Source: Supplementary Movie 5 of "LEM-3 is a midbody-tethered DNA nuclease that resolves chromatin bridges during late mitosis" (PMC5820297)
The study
The authors film early C. elegans embryos and ask whether LEM-3, a DNA nuclease, has a role in dealing with DNA that still links chromosomes as cells divide. They disturb DNA replication, chromosome condensation or DNA repair, and compare normal and mutant embryos.

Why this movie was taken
To follow LEM-3, chromatin and the plasma membrane together in one live embryo during its first division. The embryo was treated with capg-1 RNAi, which depletes a condensin I subunit and is used to make chromatin bridges between separating chromosomes. It expresses YFP-LEM-3 (the nuclease), mCherry-PH (plasma membrane) and mCherry-H2B (chromatin). In this single-panel movie the mCherry markers should be red, so membrane and chromatin share a colour, and YFP-LEM-3 green (inferred from the frames). Spinning-disk confocal; the methods give one image every 10 s. No clock or scale bar is visible in the frames checked.

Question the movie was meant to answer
Where and when is LEM-3 seen relative to the membrane and chromatin during division, and what happens to any chromatin between the separating nuclei?

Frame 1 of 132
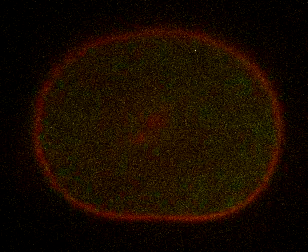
The one-cell C. elegans embryo is about to divide its chromosomes and then its cytoplasm. Normally condensin compacts the replicated chromosomes and helps sister DNA molecules disentangle, the spindle pulls the sisters apart in anaphase, and an actomyosin ring draws the membrane inward between them until only a narrow midbody bridge joins the daughters. Depleting CAPG-1 weakens condensin I, so sister chromatids may stay entangled and stretch chromatin across the division plane just as the furrow closes. The experiment asks whether LEM-3, a nuclease able to cut DNA, appears at that place and time.

At present the embryo is still a single, undivided cell: mCherry-PH traces an unbroken membrane around it, with no furrow. Near the centre, mCherry-H2B marks two small, faint patches lying close together. They are probably parental chromatin before or around its alignment on the spindle, though they could be parts of one chromosome mass crossing the focal plane; the signal is too weak to fix the stage. YFP-LEM-3 is dim and spread through the cytoplasm with a few weak specks, some perhaps yolk autofluorescence, and shows no clear enrichment on chromatin or membrane. This gives the baseline for any later recruitment.

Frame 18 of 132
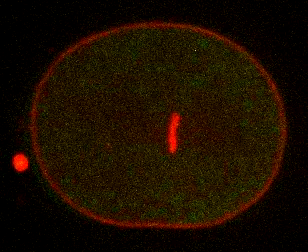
The embryo has brought its chromosomes into a metaphase plate. The two mCherry-H2B masses, probably the maternal and paternal chromosome sets, come into line across the embryo, join into an irregular clump, then straighten within about 30 s into a compact bar. Kinetochore microtubules are probably balancing pull from the two poles; worm chromosomes bind microtubules along their length, which favours such a flat plate. Its orientation implies a spindle along the long axis, although the spindle is unlabelled. Part of the rise in H2B signal may be better focus rather than compaction.

Alignment therefore survives CAPG-1 depletion; any entanglement between sisters should show only when anaphase pulls them apart. A bright H2B body outside one end is probably a polar body, suggesting that end is anterior. The membrane remains unfurrowed, and YFP-LEM-3 stays diffuse and patchy with no enrichment on the plate, so metaphase chromatin does not visibly recruit it.

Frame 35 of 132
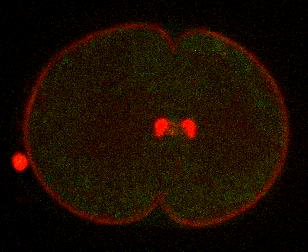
The embryo has entered anaphase with its sister chromosome sets still tethered, and LEM-3 is already collecting between them. The metaphase plate shortens and thickens into a clump, then splits into two ragged masses joined by H2B strands. The masses become smoother as they move apart, while a faint H2B haze persists between them, probably the chromatin bridge expected when weakened condensin I leaves sisters entangled. They are only about a ninth to a tenth of the embryo's length apart some 90 s after splitting; in this study's embryo without visible bridges (Supplementary Movie 1) they reach about a sixth in that time. Tethers probably resist spindle elongation, though a weak spindle could also limit it.

Cytokinesis proceeds regardless: soon after the split, the membrane dents on both sides, and the furrow, at first deeper on one side, now converges near the unresolved chromatin. The actomyosin ring has therefore not visibly waited for segregation to finish. YFP-LEM-3 stays at cytoplasmic level through metaphase and the split, then in the last 20–30 s rises to about 1.5–1.8 times the surrounding cytoplasm in a soft patch between the masses, while the much brighter chromosome masses and the furrow show none. LEM-3 thus probably joins the central spindle, where worm LEM-3 has been detected before it gathers at the midbody [PMC11975286], although bridge DNA in the same place could also hold it.

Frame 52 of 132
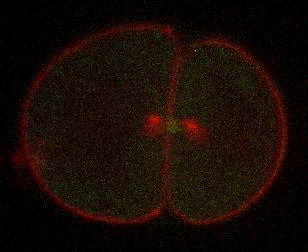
The embryo has nearly completed cytokinesis across chromatin that was still linked, and its midzone YFP-LEM-3 is being compacted where the membranes converge. The actomyosin ring has drawn mCherry-PH membrane inward from both sides until it meets, or almost meets, between the chromosome masses, leaving a larger presumptive AB cell beside the polar body and a smaller P1. As the furrow advanced, a faint H2B strand still spanned the gap, supporting a real bridge, and the masses moved only from about a ninth to a seventh of the embryo's length apart.

LEM-3 remains a soft midzone patch, about 1.5–2 times cytoplasm, for roughly the first 100 s, then shrinks and brightens into a distinct focus in the last 40–50 s as the furrow closes on the forming midbody. This order fits LEM-3 riding on midzone material that the ring squeezes together. Bridge DNA is not required for such a focus, because one also forms in this study's embryo without visible bridges (Supplementary Movie 1), but it could add to it. The H2B masses now look dimmer and more diffuse, perhaps decondensing, but the polar body blurs too, so focus has shifted. The strand's poor visibility therefore does not show that it has been cut.

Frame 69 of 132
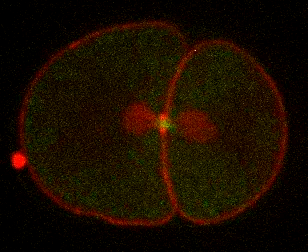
Both daughters are rebuilding interphase nuclei while their chromatin probably remains caught at the midbody, where LEM-3 is now concentrated. The mCherry-H2B masses swell steadily and become smooth and evenly dim, as expected when chromosomes decondense and nuclear envelopes re-form and import protein. This supports the earlier suggestion of decondensation. Their centres separate somewhat, but their inner sides taper toward the same point on the membrane, most clearly in AB; this suggests a persistent tether, since untethered nuclei normally round up.

The weak LEM-3 focus sharpens over roughly the first 90 s, then persists at the AB–P1 boundary, extending slightly into P1, while the nuclei show no enrichment. This favours retention at the midbody rather than general binding to chromatin. The mCherry signal also builds up there, but it could be packed midbody membrane, trapped bridge DNA or both. No cut is visible, and LEM-3's presence alone does not show that it is cutting.

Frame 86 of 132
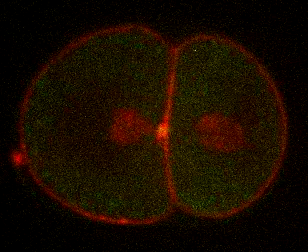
P1's nucleus is drawing away from the midbody on fine chromatin threads, while AB chromatin is held close to it. The nuclei separate slowly for the first 100 s or so, then P1 withdraws faster, perhaps under centrosome and microtubule pull; its drawn-out posterior side fits that, though microtubules are unlabelled. As the gap opens, one or two faint H2B strands span it from the LEM-3 focus to P1's nucleus, still detectable about 20 s before the end of this interval. AB moves less, and its H2B signal still narrows to a faint neck at the midbody. Both sides of the bridge therefore probably run through the midbody.

In the last 20 s the P1 strands disappear and LEM-3 dims together, while AB's nucleus and the midbody's mCherry stay bright. LEM-3 had dimmed just as abruptly earlier in the interval and recovered within 10–20 s, and P1's nucleus does not spring away now, so the midbody and its thin threads have probably slipped out of the optical section. LEM-3 otherwise keeps a steady, compact midbody focus reaching slightly into P1, with no sign of release. It is in the right place to act on a stretched bridge, but no cut is seen.

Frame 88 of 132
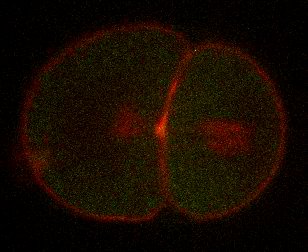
P1's nucleus is still tied to the midbody by a very fine chromatin thread. Ten seconds after the previous frame, its inner side tapers toward the boundary and a faint H2B line again crosses the gap to the LEM-3 focus, so the bridge had only left the optical section rather than parted. In the current frame the line is close to the noise, but P1's nucleus has not recoiled or rounded up.

LEM-3 is bright when the thread returns, as a compact spot at the midbody reaching slightly toward P1, then drops to roughly a third of that excess over cytoplasm in the current frame. AB's nucleus shrinks and dims in the same 10 s, and the cytoplasm fades slightly, so a local shift in focus or a small roll of the embryo explains the loss better than LEM-3 dispersal or bridge cutting. The polar body is a poor guide here, because it had already blurred while LEM-3 was still bright. The midbody's broader mCherry swelling stays bright, as expected if the smaller LEM-3 focus is lost first. The AB–P1 contact also tilts, perhaps from the same movement or from cortical reshaping. Neither cell's separation from the bridge is established.

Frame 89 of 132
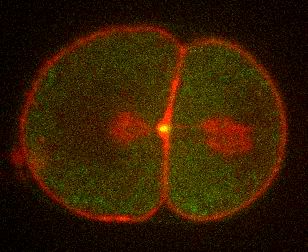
Both daughter nuclei still appear tethered to the midbody, and LEM-3 sits at the point where the two tethers meet. The compact LEM-3 focus is back within 10 s, at about four times the cytoplasmic level, and the AB–P1 contact loses some of its tilt. This supports a brief shift in focus or embryo position, rather than LEM-3 leaving and being recruited again. The cytoplasm, membranes and the empty space outside the embryo all brighten in the same step, so imaging or display settings changed, and the general brightening says nothing about protein levels.

AB's nucleus narrows to a point beside the midbody. On the other side, a fine mCherry line runs from the LEM-3 focus toward the tapered tip of P1's nucleus, fading just before it. That alignment favours a stretched chromatin bridge passing through the midbody, although a thin membrane tubule would carry the same label. The line is easier to see partly because of the brighter image.

LEM-3 does not visibly spread along the thread, so the midbody probably holds it where bridge DNA is most confined. It is well placed to cut, but no cut is visible yet.

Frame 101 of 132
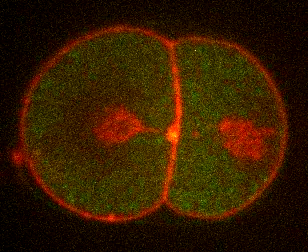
P1's chromatin thread appears to be losing its hold on the midbody, while AB's is still attached and stretching. For the first 40–50 s a fine mCherry line reaches from the LEM-3 focus toward P1's tapered tip. A small bead then forms on it close to the midbody, and over the next minute the stretch between bead and midbody fades and the bead edges away into the gap. A thread that parted near the midbody and is starting to recoil would do this, though a membrane remnant or an undetectably thin thread remains possible. P1's nucleus itself hardly moves after the bead forms; a thicker H2B projection points from it toward the posterior pole, so it may be pulled from that side too.

AB's neck is drawn into a thread about a tenth of the embryo's length, partly because its nucleus retreats and partly because the cell contact starts to bow into P1, carrying the midbody with it.

Midbody LEM-3 holds steady while P1's line is intact, falls by about half within 20 s as the bead separates, and then stays near that level. Cytoplasmic YFP stays level, so bleaching contributes little, and the focus does not recover when AB's nucleus sharpens again. Part of the LEM-3 is therefore probably leaving.

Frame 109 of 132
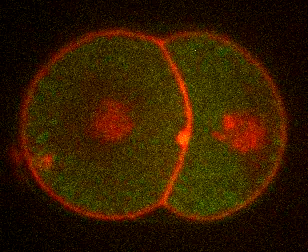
Both nuclei now appear to be free of the midbody. AB's thread still reaches it 10 s into the interval; 10 s later the whole midbody-side stretch is gone and only a short point remains on the nucleus, which rounds off over the next 20–30 s. AB chromatin is sharp at the moment of loss, so a thread parting near the midbody and recoiling into the nucleus explains it better than defocus, though a thread too thin to detect remains possible.

In P1, the bead lengthens in the same 10 s and joins a thread from the nucleus, then moves away from the midbody until only a small H2B protrusion remains on the nucleus. This makes it more likely to be the retracting end of the bridge than a membrane remnant. Both recoiling ends therefore point back to the region where LEM-3 sits.

LEM-3 falls again, to roughly a quarter of its level when both tethers were intact, while mCherry stays bright and cytoplasmic YFP is steady. Its loss thus runs alongside the bridge's apparent resolution rather than only following it. The pattern fits cutting by LEM-3, but tension could also have snapped the threads at this narrow point.

The contact bows farther into P1. This is normal in two-cell worm embryos, where higher actomyosin tension in AB's cortex raises its pressure above P1's [PMC3254656].

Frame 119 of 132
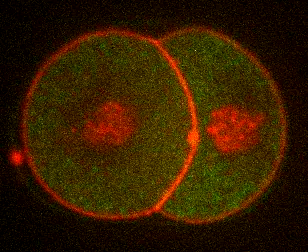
The daughters now look chromosomally separate and are probably preparing for their next division. P1's small H2B protrusion merges into its nucleus within about 20 s, supporting a retracting bridge end rather than a membrane remnant. The nucleus then enlarges and rounds up, and no thread reappears on either side of the midbody. P1's H2B stays mottled, as it already was, and AB's becomes mottled as its nucleus sharpens; early prophase condensation is possible, especially where the texture is new, but better focus could do the same, so the stage is not fixed.

In the last 40 s, P1's nucleus approaches the contact, closing more than half of the gap, and it becomes angular, with points facing the midbody and the posterior. Centrosomes and microtubules may be pulling on the envelope, but the point facing the midbody means an invisibly thin tether cannot be excluded.

LEM-3 at the midbody fades until it is only just above the signal on the neighbouring membrane, while mCherry persists as a flattening swelling, probably membrane remnant. The contact bows farther into P1 and reaches close to its full depth, continuing the pressure imbalance.

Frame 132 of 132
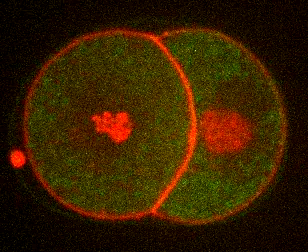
AB enters its next mitosis ahead of P1. Its H2B texture sharpens over the first 60 s into a bright ring around a dark centre, as expected when condensing chromosomes lie against the nuclear envelope. The ring then collapses within about a minute into a compact, lobed clump, probably in prometaphase after envelope breakdown, though no plate has formed. Condensin II, which is needed for prophase compaction in worms [PMC4521082], should still be present.

P1's nucleus instead loses its points and mottling, becoming rounder and smooth, so it shows no sign of condensation. AB normally leads P1 by roughly 2 min, partly because AB receives more PLK-1 and P1 has a stronger replication checkpoint [PMC7859328]. In this study's embryo without visible bridges (Supplementary Movie 1), however, P1 already has clear prophase threads when AB's chromosomes start to congress. P1 may therefore be held back further here, perhaps by bridge damage, but one embryo of each kind cannot show that.

P1's inward point lingers for about 40 s, then disappears without a thread returning, weakening the case for a hidden tether. The midbody swelling flattens into the contact, and its LEM-3 signal no longer exceeds that of the neighbouring membrane. LEM-3's visible enrichment was therefore transient, spanning the bridge's apparent resolution without proving that it cut.

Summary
Condensin I normally helps sister chromatids disentangle before anaphase; CAPG-1 depletion weakens this, while spindle and cytokinetic ring keep working. Times assume 10 s per frame. The one-cell embryo formed a metaphase plate by about 2 min 50 s, and by 5 min 40 s its chromosome masses had split but remained close, with H2B strands between them. YFP-LEM-3 began to collect between the masses at about 5 min 20 s, as the furrow ingressed, and became a distinct focus at the forming midbody by about 8–8.5 min, when the furrow closed over this linked chromatin. Nuclei then re-formed while tapering toward the midbody. As they moved apart, they drew out fine threads. P1's thread lost its midbody end by about 16 min 40 s, leaving a bead; AB's let go at about 17 min, as P1's bead also recoiled, and both remnants merged into their nuclei. LEM-3 fell by half from about 16 min and was no longer above neighbouring membrane by about 19 min 50 s. By the end (21 min 50 s) AB had entered mitosis and P1 had not.

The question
The movie answers this partly. It is clear about LEM-3's location: diffuse through metaphase and early anaphase (to about frame 32), a soft midzone patch from frame 33, a compact midbody focus from about frame 49–52, steady to frame 96 apart from one- or two-frame focus dips, half as bright by 98–101, about a quarter by 106–109 and absent from 120. The whole image brightens at frame 89 from a change in imaging or display settings, not biology. LEM-3 was never clearly enriched on nuclei or along the threads. Chromatin between the nuclei most likely stretched through the midbody, parted close to it and retracted on both sides (frames 97–111). Because membrane and chromatin share mCherry, a thin membrane tubule is not fully excluded. The timing and place fit cutting by LEM-3, but no cut is resolved. In Supplementary Movie 10, where LEM-3 carries two nuclease-domain mutations, the bridge instead persists toward the next mitosis after the same RNAi. That supports a need for LEM-3, but no midbody focus is seen there either, and a related double mutant also fails to accumulate at the midbody in the first division [PMC11975286], so cutting and localisation are not separated.

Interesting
1. P1's link began to fail before AB's, yet AB's thread vanished and P1's bead recoiled within the same 10 s. Both free ends point back to the midbody, so the weak point was probably there, whether cut or snapped. Confidence is moderate. Separately coloured H2B and membrane, faster z-stacks, and laser cutting of one thread or centrosome would test this.

2. LEM-3's focus fell in two steps, as P1's bead separated and as AB's thread was lost, while cytoplasmic YFP stayed level and midbody mCherry persisted. Bleaching therefore explains little. An embryo without visible bridges (Supplementary Movie 1) also gains and later loses a midbody focus, so bridge DNA is not needed for recruitment, and midbody ageing could explain the release. Confidence that LEM-3 left is high; the trigger is open. Compare its lifetime and amount in control and bridge-containing embryos with a midbody marker.

3. AB condensed its chromosomes while P1 stayed in interphase, although in Supplementary Movie 1 P1 is already in prophase at AB's matching stage. Bridge damage might lengthen the normal gap; confidence is low with one embryo of each. The contact's bow into P1 began about 4–5 min before AB's chromosomes collapsed into the clump and levelled off before it, so AB's mitotic rounding is unlikely to start it; it is a normal result of higher cortical tension in AB [PMC3254656]. Measure division asynchrony with and without capg-1 RNAi and checkpoint genes.

